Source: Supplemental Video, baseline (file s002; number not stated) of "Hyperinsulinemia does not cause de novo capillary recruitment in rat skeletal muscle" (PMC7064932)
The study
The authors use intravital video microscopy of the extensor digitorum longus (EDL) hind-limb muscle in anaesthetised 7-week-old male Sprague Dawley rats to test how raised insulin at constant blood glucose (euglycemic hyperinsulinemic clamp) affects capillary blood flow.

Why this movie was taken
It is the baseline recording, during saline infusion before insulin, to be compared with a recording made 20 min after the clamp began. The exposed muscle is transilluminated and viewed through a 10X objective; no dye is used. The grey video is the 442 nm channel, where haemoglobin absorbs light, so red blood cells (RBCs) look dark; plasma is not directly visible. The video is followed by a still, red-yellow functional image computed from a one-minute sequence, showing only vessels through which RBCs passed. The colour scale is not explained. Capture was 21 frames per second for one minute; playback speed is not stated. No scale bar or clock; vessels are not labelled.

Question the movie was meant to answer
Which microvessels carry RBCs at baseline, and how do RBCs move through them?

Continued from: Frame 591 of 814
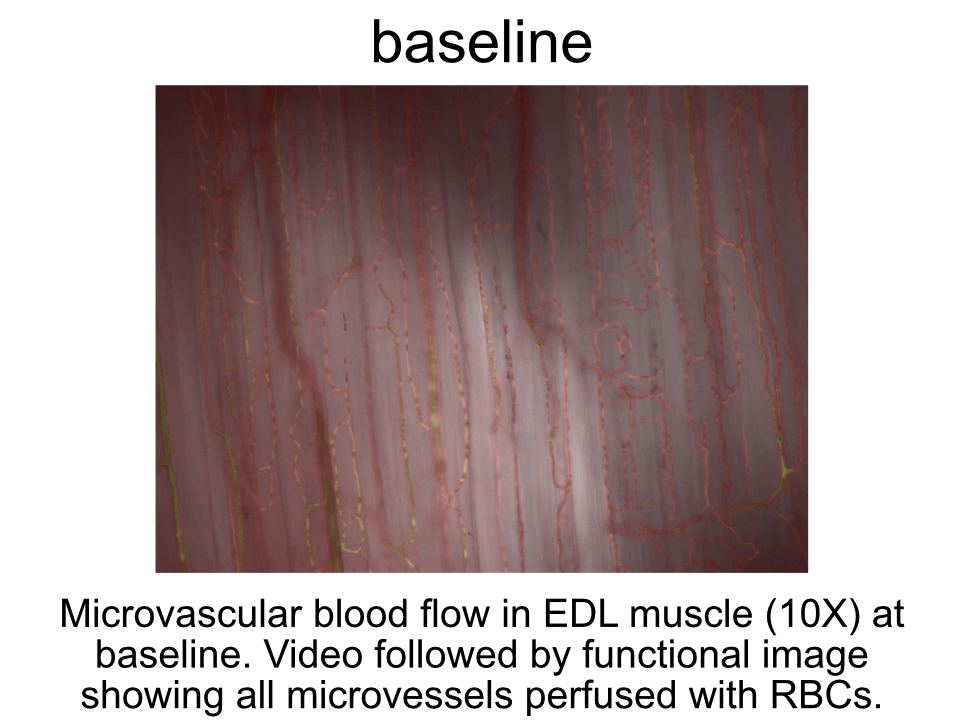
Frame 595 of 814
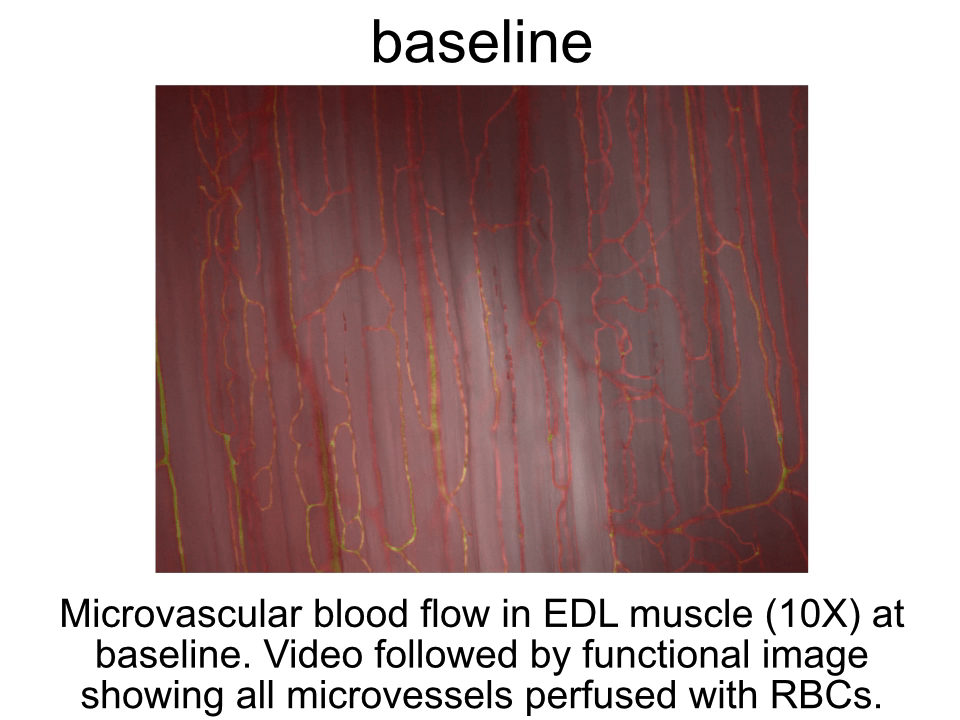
RBCs continue to move beneath the map, at a similar pace, while separate traces join into circuits. Next to the left wide vessel, a long capillary gives off an oblique branch that meets another long capillary and a descending limb, and the gaps between its RBCs are now traced through. At the far left, branching capillaries form a ladder of parallel paths, with cells in the long members running up from the lower junction that supplies them. RBCs therefore used both the long capillaries and their cross-links at some point in the minute, which suits local redistribution, though not necessarily all at once.

A few traces end blindly, such as a short spur near the central capillaries; these vessels probably leave the focal plane rather than stop. The two short files of dark RBCs still lack an obvious trace as neighbouring gaps fill. Since their cells did not move on during the live recording, halted passage is the better explanation, and a map built from changing absorption would be expected to show them only weakly.

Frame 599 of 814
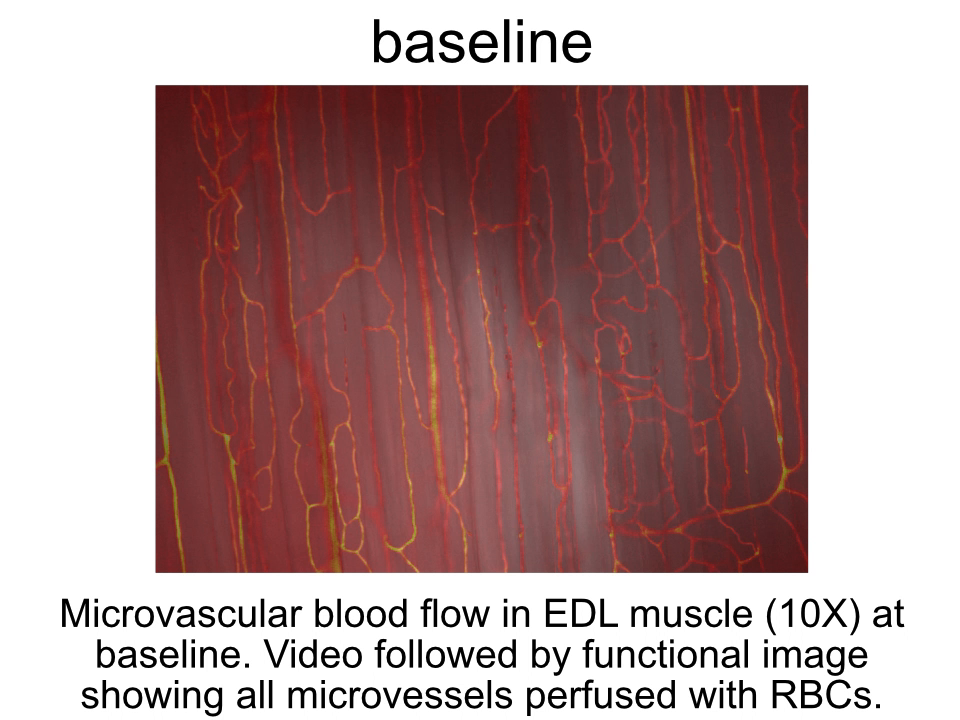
RBCs are still flowing beneath the map: in the thin capillary beside the deeper central one, a train rounds the bend toward the junction between them. The pace shows no new response, and the map fills more of the presumed plasma gaps with continuous paths. Near the top of the left wide vessel, diffuse side branches reach toward the far-left capillary ladder. Cells in that ladder run upward from their supplying junction, so these branches may drain it, although out-of-focus vessels could simply overlap.

The wide vessels, which presumably carry more RBCs than any capillary, give a broad, diffuse trace, while several thin capillaries give sharper and sometimes stronger ones. Trace strength follows how widely absorption varied at each place in the recording more closely than how dark the place became. A vessel that is always full of cells would then score low, another reason not to read trace strength as flow.

The two short files of dark RBCs still lack an obvious trace as the paths around them become continuous. Small groups of stalled cells do not mean loss of flow across the network.

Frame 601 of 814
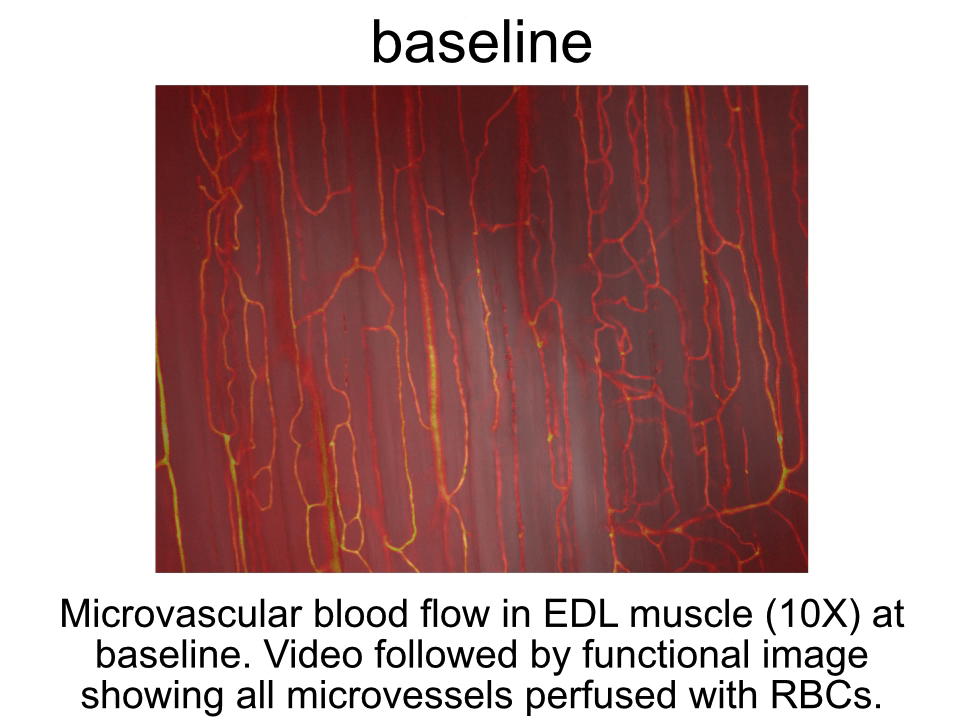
RBCs still advance over these two frames, the train in the thin capillary reaching the deeper central one it joins, and the one-minute map strengthens slightly without adding a clear path. The capillary ladder, the cross-links and the wide vessels keep the layout already described, so the picture of a connected network that carried RBCs at baseline stands.

The two short files of dark RBCs still lack an obvious continuous trace. The one nearer the central wide vessel appears to line up with a traced capillary just below it. In the live recording RBCs flickered past continually in that lower stretch while the file above did not pass on, so the file probably lies in a stalled branch that meets a flowing capillary. The file between the left wide vessel and the looping capillary likewise ends beside a capillary with moving cells. Both fit a branch without enough pressure difference, or with an obstruction, next to well-perfused paths.

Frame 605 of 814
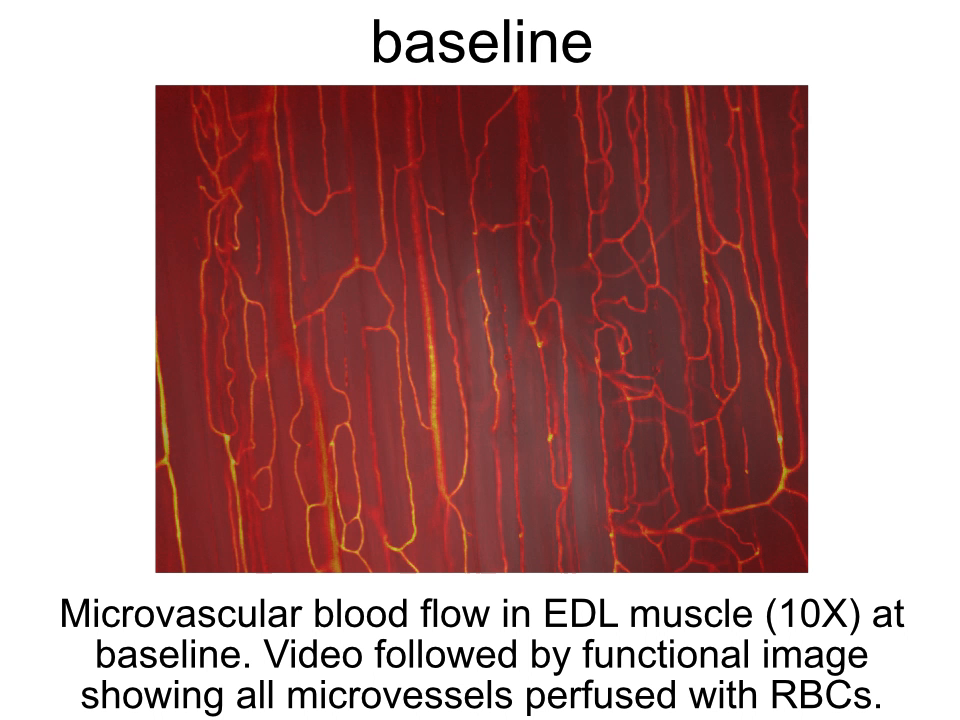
The live flow now stops being recorded: within this interval the last RBCs stop changing place because the live view holds on one image, not because blood has halted. It fades beneath the one-minute map.

The map now bears on the two short files of dark RBCs. The file nearer the central wide vessel gains a faint trace in line with the capillary below, and the file between the left wide vessel and the looping capillary shows a weak, broken one. These traces do not show that RBCs used the paths. The same cells were in view throughout the live recording and shifted by no more than about a cell length, and such small displacement of stalled cells would leave weak beads. The continuous trace below comes from a neighbouring stretch in which cells were moving.

Elsewhere the ladder, cross-links and right-hand arteriole keep the same layout, with no clear new connection.

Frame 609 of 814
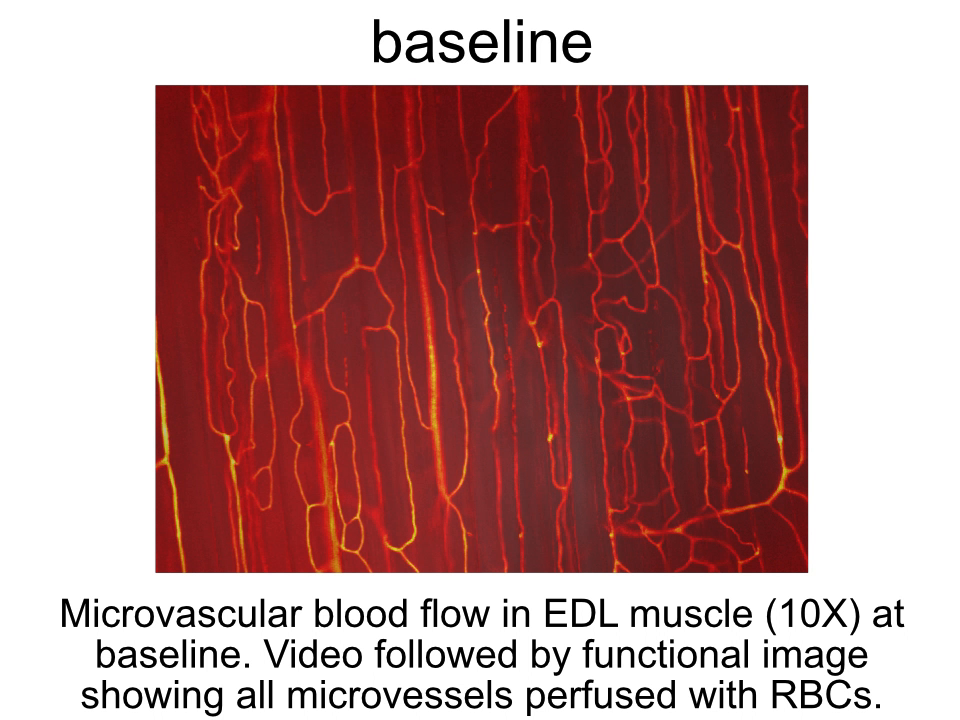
The held live image has nearly faded, so what remains is almost entirely the one-minute record of where RBCs travelled and nothing here reports current flow. The ladder, cross-links, looping capillary and right-hand arteriole keep the same layout, supporting a connected network that carried RBCs at baseline.

The two short RBC files keep their traces as the live cells fade, so those traces belong to the map and are not just leftover cells. Both are beaded, unlike the smooth lines of neighbouring capillaries, where many passing cells filled in every position. The beads match the places where individual RBCs stood through the live recording, some without moving and some shifting by up to about a cell length. They therefore mark stalled cells rather than sparse traffic. The capillary left of the central wide vessel, stalled for most of the recording and flowing by its end, has by contrast a strong, continuous trace, because new RBCs eventually swept along it.

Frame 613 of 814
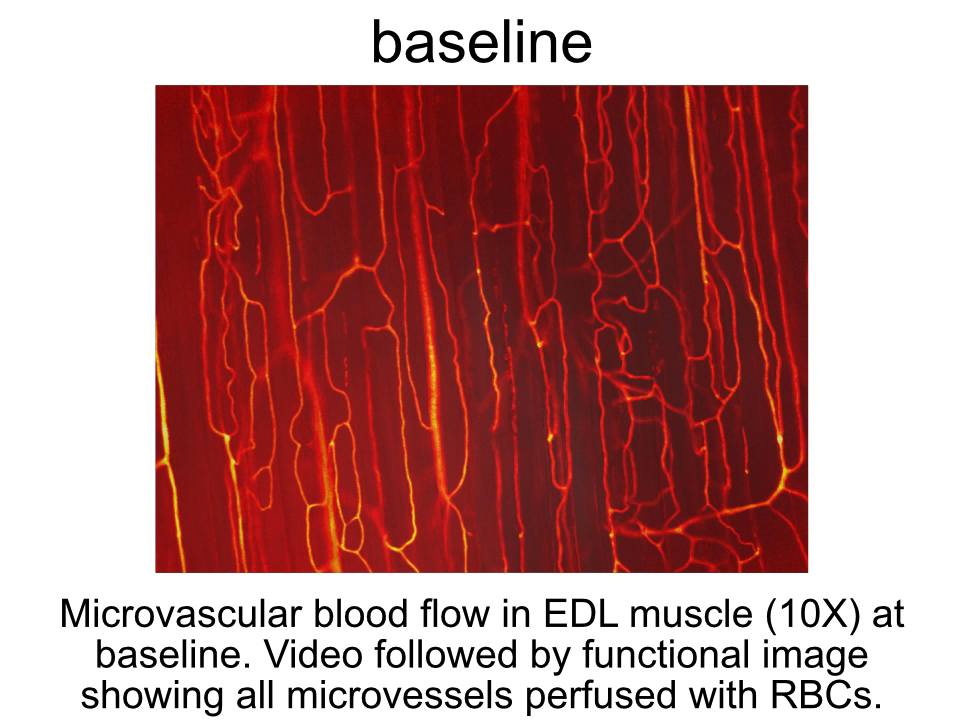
The live view is now almost gone, and the one-minute map adds no clear path or connection. The ladder, cross-links, wide vessels and right-hand arteriole keep their layout, so the reading of a connected network that carried RBCs at baseline stands.

The two short RBC files stay beaded as the last live contrast clears, so an incomplete fade does not explain their gaps; the cells in them stood almost still during the recording. In other rat muscle work, capillaries whose RBCs are stationary for at least 10 s are counted as non-flowing (PMC8087980), although the unknown playback speed prevents applying that limit exactly here. The pattern does not show whether plasma flowed, but standing RBCs in tubes about their own width make much plasma flow past them unlikely, so these segments probably delivered little fresh glucose or insulin.

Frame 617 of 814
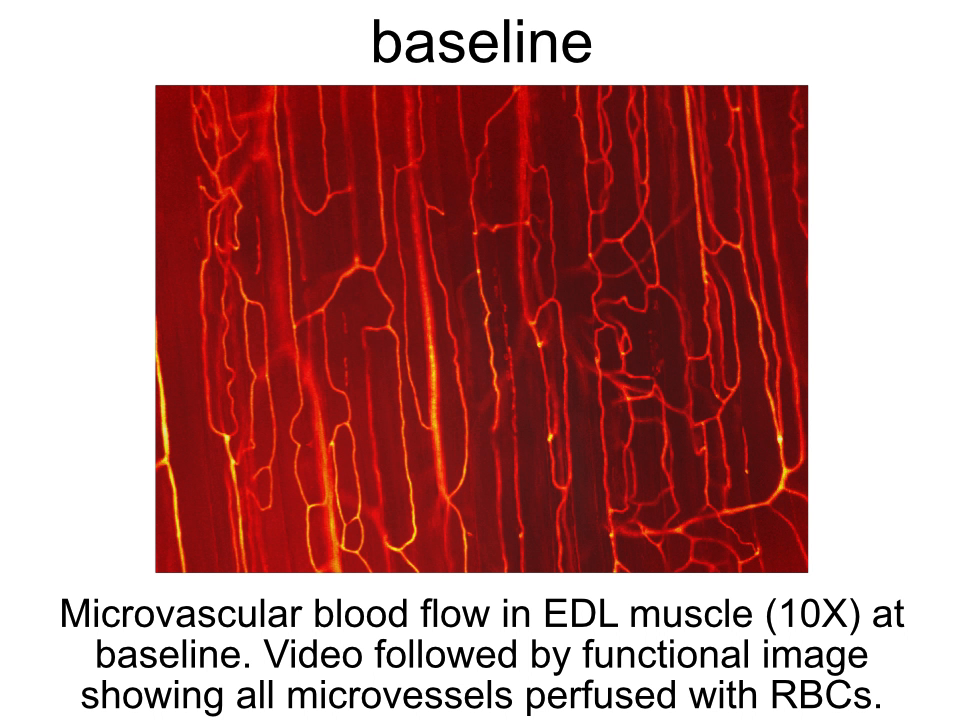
The last trace of the live view clears from the one-minute map, and no path, gap or connection changes, so the picture of a connected network that carried RBCs at baseline stands.

The two beaded RBC files keep their gaps, and they are not unique. A short, isolated trace lies between the far-left capillary ladder and the left wide vessel: during the live recording two RBCs rested there, slid a few cell lengths late on, then stopped, and the trace covers just that stretch. A faint broken one among the branched capillaries on the right marks further cells that stood still. A few capillary segments were thus stalled or nearly so while most neighbours received enough passing cells to be traced continuously. Uneven RBC partitioning alone would space cells out rather than stop them, so these branches probably had too little driving pressure or an obstruction. The summed map alone could not have separated these causes.

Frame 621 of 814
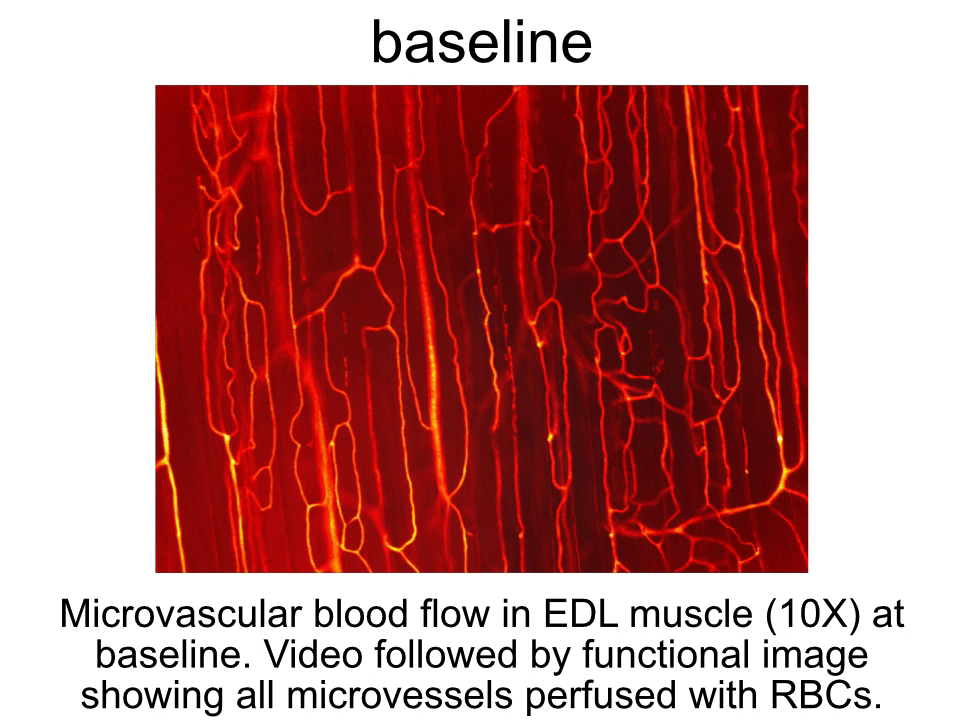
The one-minute map is now essentially settled, with no path, gap or connection changing, so it stands as a fixed record of where RBCs travelled before insulin.

The beaded capillary segments keep the same gaps now that the live view is gone, so the gaps belong to the minute of recording and mark places where RBCs stood almost still. During the live recording one capillary left of the central wide vessel went from stalled to flowing on its own, and RBC speed fell and rose across much of the field. A beaded segment that filled in after insulin would therefore not by itself show recruitment. A consistent change across many capillaries would be stronger evidence, and even then the map would need cell speed and spacing from the live sequence to show how much flow had changed.

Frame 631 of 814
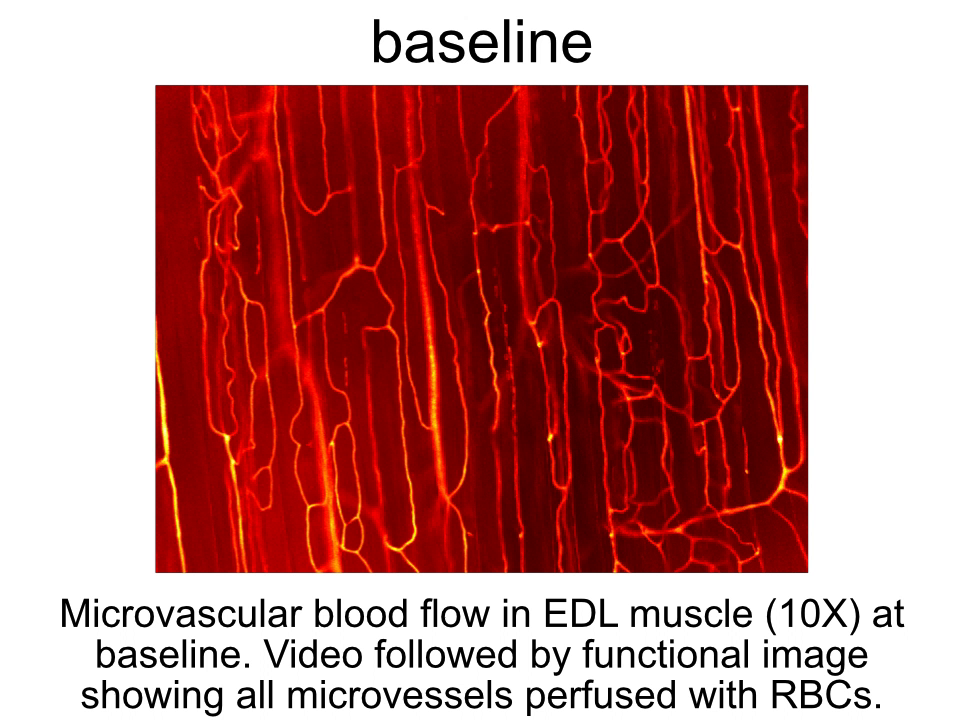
The one-minute map holds every path, gap and connection, so it adds no evidence about timing, speed or direction. The beaded capillary segments keep the same gaps, as expected of stalled RBCs recorded in a finished map.

The settled map does show how RBC routes differ in shape across the muscle. Many capillaries run straight along the fibres, whereas one in the far-left ladder is wavy and a group right of the central wide vessel bends sharply and loops. In other work, muscle capillaries are more tortuous at short sarcomere lengths (PMC10165549), but straight and winding paths side by side here suggest that local branching also matters. Winding paths probably give RBCs a longer route and more surface for exchange, though the map cannot show whether they delivered more oxygen.

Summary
The EDL's capillaries run mostly along its fibres, joined by short cross-links and connected to wider vessels. RBCs pass in single file, carrying oxygen, while plasma, unseen here, carries glucose and insulin. RBCs kept moving in most capillaries through the live recording, which continues under the fade to about frame 603 (playback speed unknown, so frames cannot be converted to seconds). The right-hand wider vessel feeds capillaries and is probably a terminal arteriole; the central wide vessel receives the small arch and is probably a venule. RBC supply to single capillaries fluctuated: the looping capillary alternated between nearly continuous columns and spaced cells, its neighbour carried trains to its curved end, and the arch nearly emptied by 241 and refilled by 321. RBC speed also changed across much of the field, falling to about three quarters of its early value around 225 to 321, then rising to about one and a half times it after 385. A few files stayed stalled throughout. One capillary left of the central wide vessel, stalled at first, crept from about 265 and flowed from about 445, while a thin capillary beside the deeper central one paused from about 365 to 475. Visible vessel calibres did not clearly change. From about 575 to 630 the view faded into the one-minute map, which then stayed unchanged.

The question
The movie largely answers the question. The one-minute map (clearest at 621 and 631) shows which in-focus vessels carried RBCs: most straight and winding capillaries, cross-links, the arch, the wide vessels and the right-hand arteriole. Its beaded segments mark RBCs that stood almost still, and capillaries holding only plasma would be missed. The live frames show how RBCs moved: in single file, as spaced cells or dense trains, with direction visible in many capillaries and opposite in some neighbours. The looping capillary's neighbour, for example, runs to its curve and returns through the deeper central capillary. Relative speed can be followed, but absolute speed needs a scale and clock. The movie cannot show insulin's effect, because it is baseline only.

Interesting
1. RBC speed fell and rose together in many capillaries while cell spacing changed separately in each. This could mean that upstream supply sets the pace and branch-point partitioning sets the spacing. I am confident of both patterns, less so of the causes. Tracking RBC flux at single junctions together with upstream arteriolar diameter and blood pressure would test it.

2. The capillary left of the central wide vessel restarted on its own at about 445, while short files nearby stayed stalled to 603. I am confident of the stall and restart; whether pressure or an obstruction was responsible is a guess. Repeated baseline recordings with a fluorescent plasma tracer would show how often this happens without insulin and whether plasma still flows.

3. Straight capillaries lie beside wavy, looped ones, especially right of the central wide vessel (631). The shapes are clear; longer transit and greater exchange are guesses. Measuring path length, RBC transit time and haemoglobin saturation, at several muscle lengths, would test this.

